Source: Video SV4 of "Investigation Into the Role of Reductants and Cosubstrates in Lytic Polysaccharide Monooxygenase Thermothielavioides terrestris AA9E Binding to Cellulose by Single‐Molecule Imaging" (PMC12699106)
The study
The authors use single-molecule TIRF microscopy to watch a fluorescently labelled, copper-dependent, cellulose-active enzyme (TtAA9E) on purified algal cellulose fibrils, varying oxygen-scavenging buffer, reductant and copper.

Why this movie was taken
It is part of the copper test. The enzyme is the apo form (EDTA-treated, about 95% of copper removed), in GODCAT oxygen-scavenging buffer at pH 5 with 10 mM EDTA and no ascorbic acid. Another movie shows the same field with ascorbic acid. No cells are present. Single channel, one panel: bright spots are Cy5 on the enzyme; the cellulose itself is unlabelled. Laser excitation covers a roughly 50 µm wide area. Acquisition is stated as 1 s per frame and playback as 7 fps, but this file contains many repeated frames, so real timing per file frame is uncertain. No clock or scale bar.

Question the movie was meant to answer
Does the copper-depleted enzyme bind to cellulose fibrils without added reductant, and if so where and how much over time?

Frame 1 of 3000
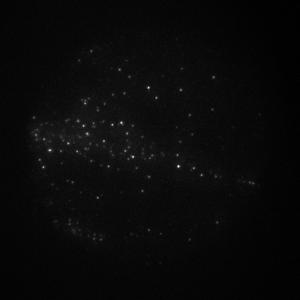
The system is TtAA9E, a fungal enzyme that helps open up crystalline cellulose, placed on purified algal fibrils. In AA9 enzymes generally, two histidines hold a copper ion in a flat face that docks onto the cellulose surface. A reductant converts Cu(II) to Cu(I), which then uses hydrogen peroxide or oxygen to break glycosidic bonds, and in related enzymes reduction also tightens binding. Here most of the copper has been stripped, EDTA chelates stray metal, no ascorbic acid is present and GODCAT scavenges oxygen, so catalysis should be minimal. The test is whether the protein surface alone can hold cellulose.

Enzyme is already on the surface: many dozens of Cy5 spots are sharp, meaning those molecules stay put long enough to be imaged. They crowd into a broad band that narrows to a thin, beaded tail, with a smaller curved cluster apart from it. These alignments probably trace unlabelled fibrils or bundles, suggesting that binding does not require a full copper complement, although the residual 5% holo-enzyme could contribute. Isolated spots elsewhere may be enzyme stuck to glass or to sparse fibrils. The brightest may hold several molecules, but uneven illumination could also contribute. One frame cannot reveal residence times or whether binding is at equilibrium.

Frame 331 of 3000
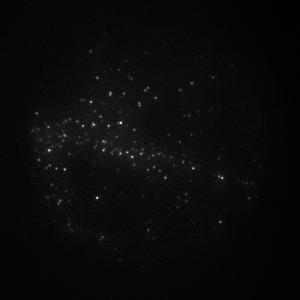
The copper-depleted enzyme exchanges on the surface while the amount bound rises: resolved Cy5 signals climb from about 100 to about 115 per frame, with the increase mostly away from the band. That suggests the surface was still filling when recording began. The band and its beaded tail stay decorated, with about half of the bright sites still or again occupied and about half newly lit; new ones line the band's lower edge, while bright sites partway along the tail have been lost. Arrivals probably bring enzyme from solution, although some could be Cy5 recovering from a dark state; losses could be dissociation or photobleaching. Continued occupation of the same tracks strengthens the case for binding along fibrils without added reductant.

Residence is uneven. Sites on the band's upper and lower edges, inside it and where the tail begins stay bright, probably through tightly held enzyme, small clusters or rapid rebinding. Many isolated spots away from the band also come and go, so they are not all permanently stuck. Nothing here shows sliding.

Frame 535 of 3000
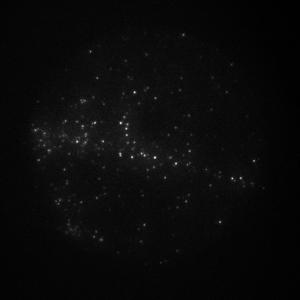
TtAA9E keeps turning over on the cellulose while slowly accumulating: resolved signals rise from about 115 to about 125 per frame. Arrivals therefore still slightly outnumber losses. The band and tail stay decorated under continued illumination, so fresh enzyme is probably replacing molecules that detach or bleach, although Cy5 recovering from dark states could contribute.

The turnover is patchy. Enzyme occupies one site on the band's upper edge and one where the tail begins throughout, while roughly half of the other bright sites change. One isolated site below the band dims, brightens and dims again without emptying, suggesting added molecules, repeated binding or dye blinking. Near the tail's far end, a bright pair of molecules is now bound as an earlier bright site closer in fades.

A short row of enzyme now crosses the gap between the band's upper edge and the tail. It may mark a crossing fibril, or a loose one moving into the evanescent field, but a single appearance could be chance.

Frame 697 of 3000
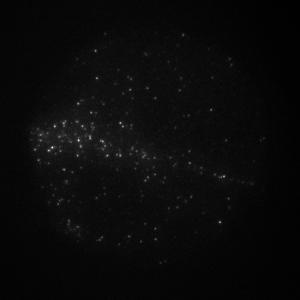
The apo-TtAA9E preparation keeps exchanging on the same cellulose tracks and creeps upward, to almost 130 resolved signals per frame, with the small gain away from the band and tail. Bright spots are now concentrated in the wide part of the band, whereas the start of the tail has dimmed.

Several long visits end here. The enzyme held where the tail begins since the opening vanished in one step, and the bright pair near the tail's far end went one after the other, each from a steady level straight to nothing. Such all-or-none losses are what single dye-labelled molecules give when they dissociate or bleach. The persistent site on the band's upper edge flickered brighter, then settled near 60% of its former level without emptying, consistent with one of a few labelled molecules being lost. An isolated spot far below the tail stays lit throughout, so long residence alone does not prove cellulose binding; that molecule may be stuck to glass.

The short row bridging band and tail quickly dispersed and did not re-form, weakening the earlier suggestion of a crossing fibril.

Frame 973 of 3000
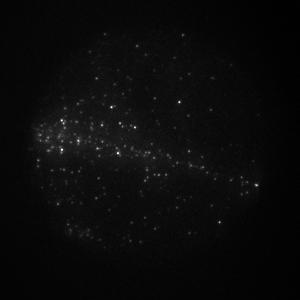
TtAA9E still exchanges on the cellulose and continues to accumulate, reaching about 140 resolved signals per frame, with gains on and off the visible tracks. Repeated visits now reveal finer tracks. Above the band, enzyme keeps lighting a short, slanted row. One very bright molecule landed there, stayed about a third of the interval and was lost, and another nearby was briefer; weaker spots along the row remained throughout. This probably marks a thin separate fibril. Enzyme also repeatedly occupies a nearly straight row continuing from the band's upper edge as the tail diverges, which chance landings would hardly produce.

Toward the tail's far end, bright molecules present at the start were quickly lost, and a changing group now binds farther out, ending at one very bright position. Separate arrivals explain this better than sliding, since no molecule can be followed between them.

Some sites hold on much longer, including one inside the band and the one on its upper edge. Away from the visible tracks, another molecule arrived above the tail and has stayed, reinforcing the caution that long residence is not specific to cellulose.

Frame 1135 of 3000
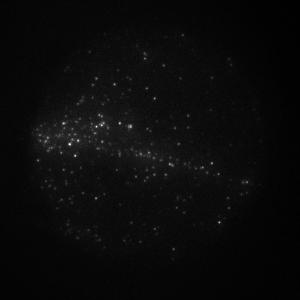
TtAA9E continues to exchange while accumulation proceeds slowly, to nearly 150 resolved signals per frame, and its turnover is now resolved between neighbouring sites. The straight row leaving the band's upper edge remains decorated, strengthening the case for a thin fibril there. At its outer end, one bright position held enzyme for about half the interval before emptying. A nearby position closer to the band then brightened into a broad spot, probably two or more molecules too close to resolve. This could be a new arrival or a short displacement, but nothing here shows sliding.

Below the band, two adjacent enzymes appeared and persisted together until one signal was lost and the other stayed, as expected if each molecule dissociates or bleaches independently. Several more molecules landed around a long-occupied site on the upper edge, perhaps a locally accessible patch of cellulose, although chance clustering is possible.

The very bright position at the tail's far end was soon lost, as was a bright isolated molecule above the tail. The isolated site below the tail persists, so off-track residence also varies widely.

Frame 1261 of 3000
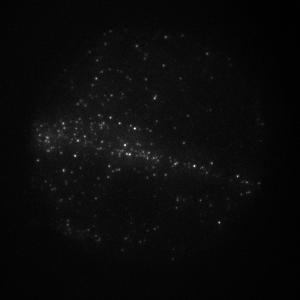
TtAA9E keeps exchanging and is now accumulating more clearly, from nearly 150 to about 160 resolved signals per frame, mainly in the band and tail. Binding on the thin track leaving the band's upper edge now looks unusually durable. At its outer end, at or within a fraction of a micrometre of the position that emptied earlier, enzyme landed very bright and stayed, dimming only slightly. That small loss is less than expected if one of two equal dyes had gone. Another molecule joined nearer the band and also stayed, while a position between them remained occupied throughout. Several long-lived sites in line further support a separate fibril and could reflect tighter-binding cellulose, residual copper-loaded enzyme or small aggregates.

Elsewhere visits are shorter. The bright group on the band's upper edge dimmed, and one bright site inside the band emptied. Three bright positions now light up near the start of the tail, too recently to judge their persistence. Farther along the tail, one molecule arrived early and remained. Since Cy5 at several sites survives this long, rapid losses probably include dissociation, although bleaching is random and cannot be excluded.

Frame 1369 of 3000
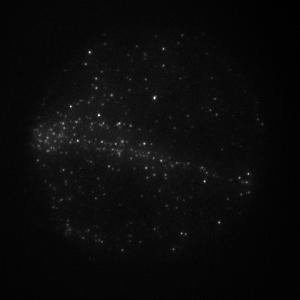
Enzyme continues to accumulate overall, to nearly 180 resolved signals per frame, the most so far, yet the thin track leaving the band's upper edge has lost its brightest molecules. Its outer bright site emptied in one step almost at once. Immediately afterwards a similarly bright enzyme appeared about 3 µm farther out along the same line, held for more than half of the interval and vanished. The close timing would fit a hop, but an independent landing is equally possible, because nothing was followed between them. A position nearer the band was then lost as well, while the site between stayed occupied. The durability noted earlier was therefore temporary and site-specific, weakening the case for unusually tight binding along the whole track. Just inward, another position flickered repeatedly between bright and dim in place, which fits Cy5 blinking or rapid rebinding.

At the start of the tail, the three bright molecules were lost, as expected from dissociation or bleaching. The long-held molecule farther along also disappeared. Above the band, weak spots again lined the slanted row, strengthening the case for a thin fibril there. Away from the tracks, one occupied site became very bright and stayed so, probably from added molecules or a small aggregate.

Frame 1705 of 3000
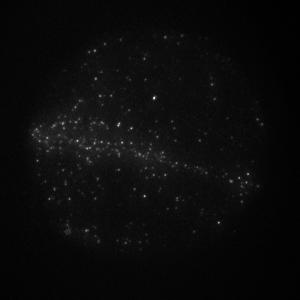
The apo-TtAA9E preparation has stopped accumulating: exchange continues around 170-180 resolved signals per frame, so arrivals and losses now roughly balance. Repeated landings also separate more of the cellulose tracks. On the slanted row above the band, several bright molecules appeared together and soon dimmed. Weaker enzyme signals then reoccupied its lower part as a tight, steep line that bends into a flatter stretch. Reuse of this bent path makes a thin curved fibril, or two meeting fibrils, more convincing. Where the tail begins, enzyme also lines a straight upper row beside the denser lower one, probably marking separate fibrils within a bundle.

A burst of bright sites in the wide band vanished quickly, while the long-held sites inside it and on its upper edge stayed occupied. On the thin track leaving the upper edge, a newly arrived molecule persisted beside a site that brightened, briefly split and became double again, consistent with molecules joining and leaving. At the tail's far end, a small group has remained throughout, unlike the earlier short visits there. Both very persistent off-track sites also remain, so long residence is still not cellulose-specific.

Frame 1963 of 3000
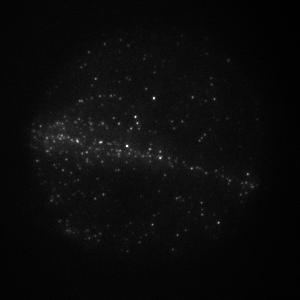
TtAA9E still exchanges without clear net gain or loss, while binding along the fibril above the band has shifted. The steep lower part seen earlier has nearly emptied, but the flatter, gently arched stretch stayed decorated by enzyme, supporting a real fibril there.

On the thin track leaving the upper edge, the double site soon dropped to one weaker signal, which then persisted, as expected if one of two neighbouring molecules dissociated or bleached. Farther out, three molecules arrived at different times near a long-held one and remained, forming a short steep row that could mark a crossing fibril or chance landings.

Enzyme has newly brightened a line through the middle of the band toward the tail. One very bright molecule there arrived late, and an older site has broadened, probably by gaining a neighbour. Away from the tracks, another site between the upper-edge track and the tail became very bright and then dimmed in place.

The brightest off-track site fell to about half its brightness and then recovered in place. Blinking or rebinding of very few molecules explains this more easily than the larger aggregate suggested earlier.

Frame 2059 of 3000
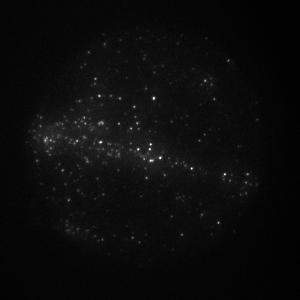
TtAA9E keeps turning over with no clear net gain or loss, but the short steep row beyond the upper-edge track has lengthened. A further molecule landed in line at its upper end and stayed, while the lower end brightened and then dimmed. With four sites in line repeatedly occupied, a short crossing fibril is now more likely than chance landings.

Inside the band, the very bright late arrival disappeared quickly and the line of enzyme it belonged to faded, so that brightening was transient. A single site on the upper-edge track became a close group and remained so, consistent with added enzyme, whereas the long-held broad site in the band barely changed. Several bright molecules landed late at the start of the tail, and others farther out have persisted longer.

Off the tracks, a second molecule bound beside the brightest site, persisted through most of the interval and vanished while its neighbour remained, as expected from independent dissociation or bleaching. An unseen cellulose fragment or a sticky glass patch could hold both.

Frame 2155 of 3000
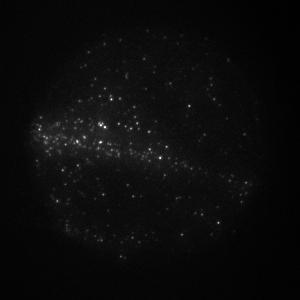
TtAA9E keeps exchanging without clear net gain or loss, but much of the bright binding along the tail has been lost. Several molecules at its start disappeared early, another was lost midway, and the bright signal near the far end went soon after. One site at the start brightened and dimmed repeatedly in place, which fits blinking or rapid rebinding better than one continuously bound, steadily emitting molecule.

The short steep row beyond the upper-edge track stayed occupied at every sampled moment, further supporting a crossing fibril, although its uppermost signal weakened late. Beside the close group on the upper-edge track, a bright molecule appeared, vanished, then returned to the same place and remained; the group itself brightened at the end, probably by gaining another molecule. Enzyme also newly brightened a site on the arched fibril.

The brightest off-track site dimmed and then emptied, as expected if a few molecules dissociated or bleached in turn. It was therefore long-lived but not permanent, while the one below the tail remains.

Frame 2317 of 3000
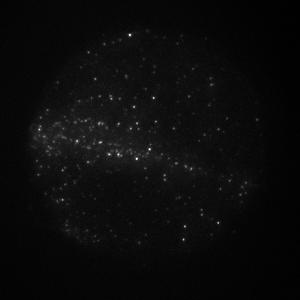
TtAA9E keeps exchanging on the cellulose with no clear net gain or loss, and much of this interval's change is the undoing of earlier binding or loss. The close group on the upper-edge track soon lost its added brightness, settling to a weaker pair that persisted. The broad, long-held site inside the band also dimmed somewhat and became elongated, as expected if it held neighbouring molecules and one dissociated or bleached.

The short steep row was partly vacated: its upper sites dimmed or emptied, then the uppermost brightened again. It was therefore not continuously occupied in full, although reuse of the same places still favours a crossing fibril. Changing enzyme kept the arched fibril decorated throughout.

Above the tail, the brightest off-track site, which had just emptied, refilled at once at the same place and stayed lit. So exact a return suggests a particular binding spot, or Cy5 emerging from a dark state, rather than chance sticking. The persistent site below the tail remains too. On the band's lower edge, one very bright visit ended quickly. Three bright positions appeared there or at the tail's start only at the end, too late to judge.

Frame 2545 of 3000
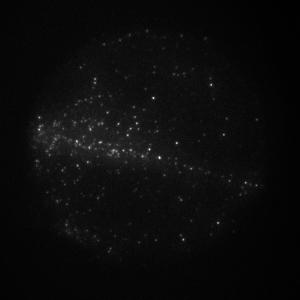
TtAA9E keeps exchanging without clear net gain or loss, and the arched fibril above the band now shows complete visits at neighbouring crest sites. Enzyme became very bright at one crest position early and held there for nearly half of the interval. Before it was lost, a second, equally bright molecule landed about 2 µm along the arch and stayed until it vanished in one step at the end. Their overlap shows two molecules rather than one that moved. Neighbours filled in a beaded line meanwhile. The three bright molecules at the band's lower edge and tail start, by contrast, were soon gone.

On the short steep row, another molecule filled a gap early and stayed. The uppermost signal weakened, while a new site brightened at the lower end only at the close; this further supports a crossing fibril. Midway along the tail, one site brightened for several samples and returned to a weak level, as if extra enzyme had joined and left.

Above the arch, one molecule arrived beside a site that had long been occupied, and the two persisted as a pair, perhaps on an unseen fragment or on glass. The persistent off-track signals above and below the tail remain too.

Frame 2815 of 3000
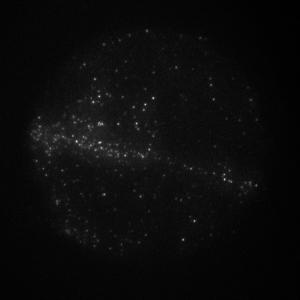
TtAA9E keeps exchanging without clear net gain or loss, and the limits of its longest off-track stays are now visible. Of two steady molecules below the tail, one disappeared only at the end. Another appeared nearby at about the same time, but nothing shows that it moved there. The two adjacent molecules above the arch became one, as expected from independent dissociation or bleaching.

On the arched fibril, enzyme re-brightened the crest, between the two positions used before, and held there; a bright flash beside it comes only at the end, too late to count as a visit. The crest is thus reused rather than used up. The short steep row lost its lower sites in turn while its middle stayed occupied. A very bright molecule beside the upper-edge track arrived in one step, held steady for about a third of the interval and left in one step.

Along the tail, enzyme built up at one site to become the brightest on it, then vanished, whereas a site at the tail's start stayed occupied throughout. A new tight group then lit the far end, probably separate arrivals, too recent to judge. Without added reductant, the apo preparation thus still reaches cellulose along the whole tail.

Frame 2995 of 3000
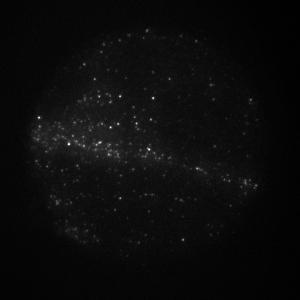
TtAA9E is still exchanging on the cellulose at the end of the recording, with no clear net gain or loss. Along the tail, several bright visits ended quickly. Later, two bright molecules landed midway along it: one was soon lost, while the other fell to roughly half its brightness and remained, as if one of two molecules had gone.

At the tail's start, the long-occupied site gained a neighbour and became a bright pair, consistent with a second molecule binding beside it. On the arched fibril, the crest stayed occupied. A new molecule landed farther along, held for about half the interval, vanished and reappeared in the same place only at the end, showing rebinding or dye recovery. The flash beside the crest was gone at once, and a different molecule then lit a spot just beside that position for about a quarter of the interval before it too was lost. The short steep row kept its middle pair, while a third molecule below was brief.

The recent arrival below the tail left quickly, but two long-lived off-track signals remain. The apo preparation therefore associates repeatedly with probable fibrils without added reductant. The frames cannot exclude a contribution from residual copper-loaded enzyme, or show whether ascorbic acid would change binding.

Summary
TtAA9E is a fungal enzyme that normally uses bound copper to cut crystalline cellulose. Here about 95% of the copper was removed, EDTA was present and no ascorbic acid was added, so the test was whether the protein still holds cellulose. Real times are uncertain, so I give frame numbers.

Enzyme was already bound at frame 1, in a band, a beaded tail and a separate curved cluster. The bound amount then rose: resolved Cy5 signals climbed from about 100 per frame to about 175 by frame 1369, then fluctuated between about 155 and 175. Signals in the band and tail rose from about 55 to 75, and those away from the visible tracks from about 30 to 80. Most steady sites did not brighten in parallel, so stronger illumination does not explain it. Crowding hides some molecules in the band.

Turnover was continuous but uneven. About 75% of bright sites were occupied 100 file frames later, half after 800 and a quarter after 2,800, against 6-8% expected by chance. These include rebinding and dye recovery. Many signals appeared and vanished in one step, as single molecules do. Accumulated landings revealed probable finer fibrils: a straight track leaving the band (clear by frame 973), an arched one above it and a short steep row (from about 1963).

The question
Mostly answered. The apo preparation associates with probable cellulose fibrils without added reductant, along the same tracks from frame 1 to 2995. It accumulates until about frame 1400 and then holds roughly steady while individual molecules exchange. The companion movie of the same field with ascorbic acid shows the band, tail, arch, upper-edge track and curved cluster decorated again, which supports their being real fibrils.

The answer is incomplete because cellulose is unlabelled, much of the gain lies off the visible tracks, residual copper enzyme could contribute, and bleaching or blinking can mimic dissociation. Without reliable timing and known enzyme concentration, the movie gives no affinity or rates. In a related AA9 enzyme, ascorbic acid increased cellulose binding by the copper form but not by the apo form (PMC5798298). Testing that here needs counts matched for history and illumination across the movies.

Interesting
1. Enzyme prefers particular positions. One site on the band's upper edge and one inside it were never empty at any examined moment, although brightness steps show molecules joining and leaving. These could be accessible or disordered cellulose patches. I am confident about the preference, but less so about rebinding, since some molecules may simply have stayed. Drift-corrected landing maps, overlaid on AFM of the same fibrils, would test this.

2. Long and short visits coexist on the same tracks. They could reflect different cellulose sites, residual copper-loaded enzyme or small aggregates. The unevenness is clear; its cause is a guess. Dwell times at several laser duty cycles, bleaching-step counts and graded copper restoration would separate these.

3. The bright site above the tail, seemingly off-track, was lit from frame 1 except for a gap of about 40 file frames near 2140, and returned to the same place. In the ascorbic acid movie the arched fibril appears to continue in a straight line through this site, so it may lie on cellulose too sparsely occupied here to see. Two other long-lived off-track sites, below the tail, have no counterpart there and may be on glass. Cellulose staining afterwards, cellulose-free glass and washing out free enzyme would discriminate.

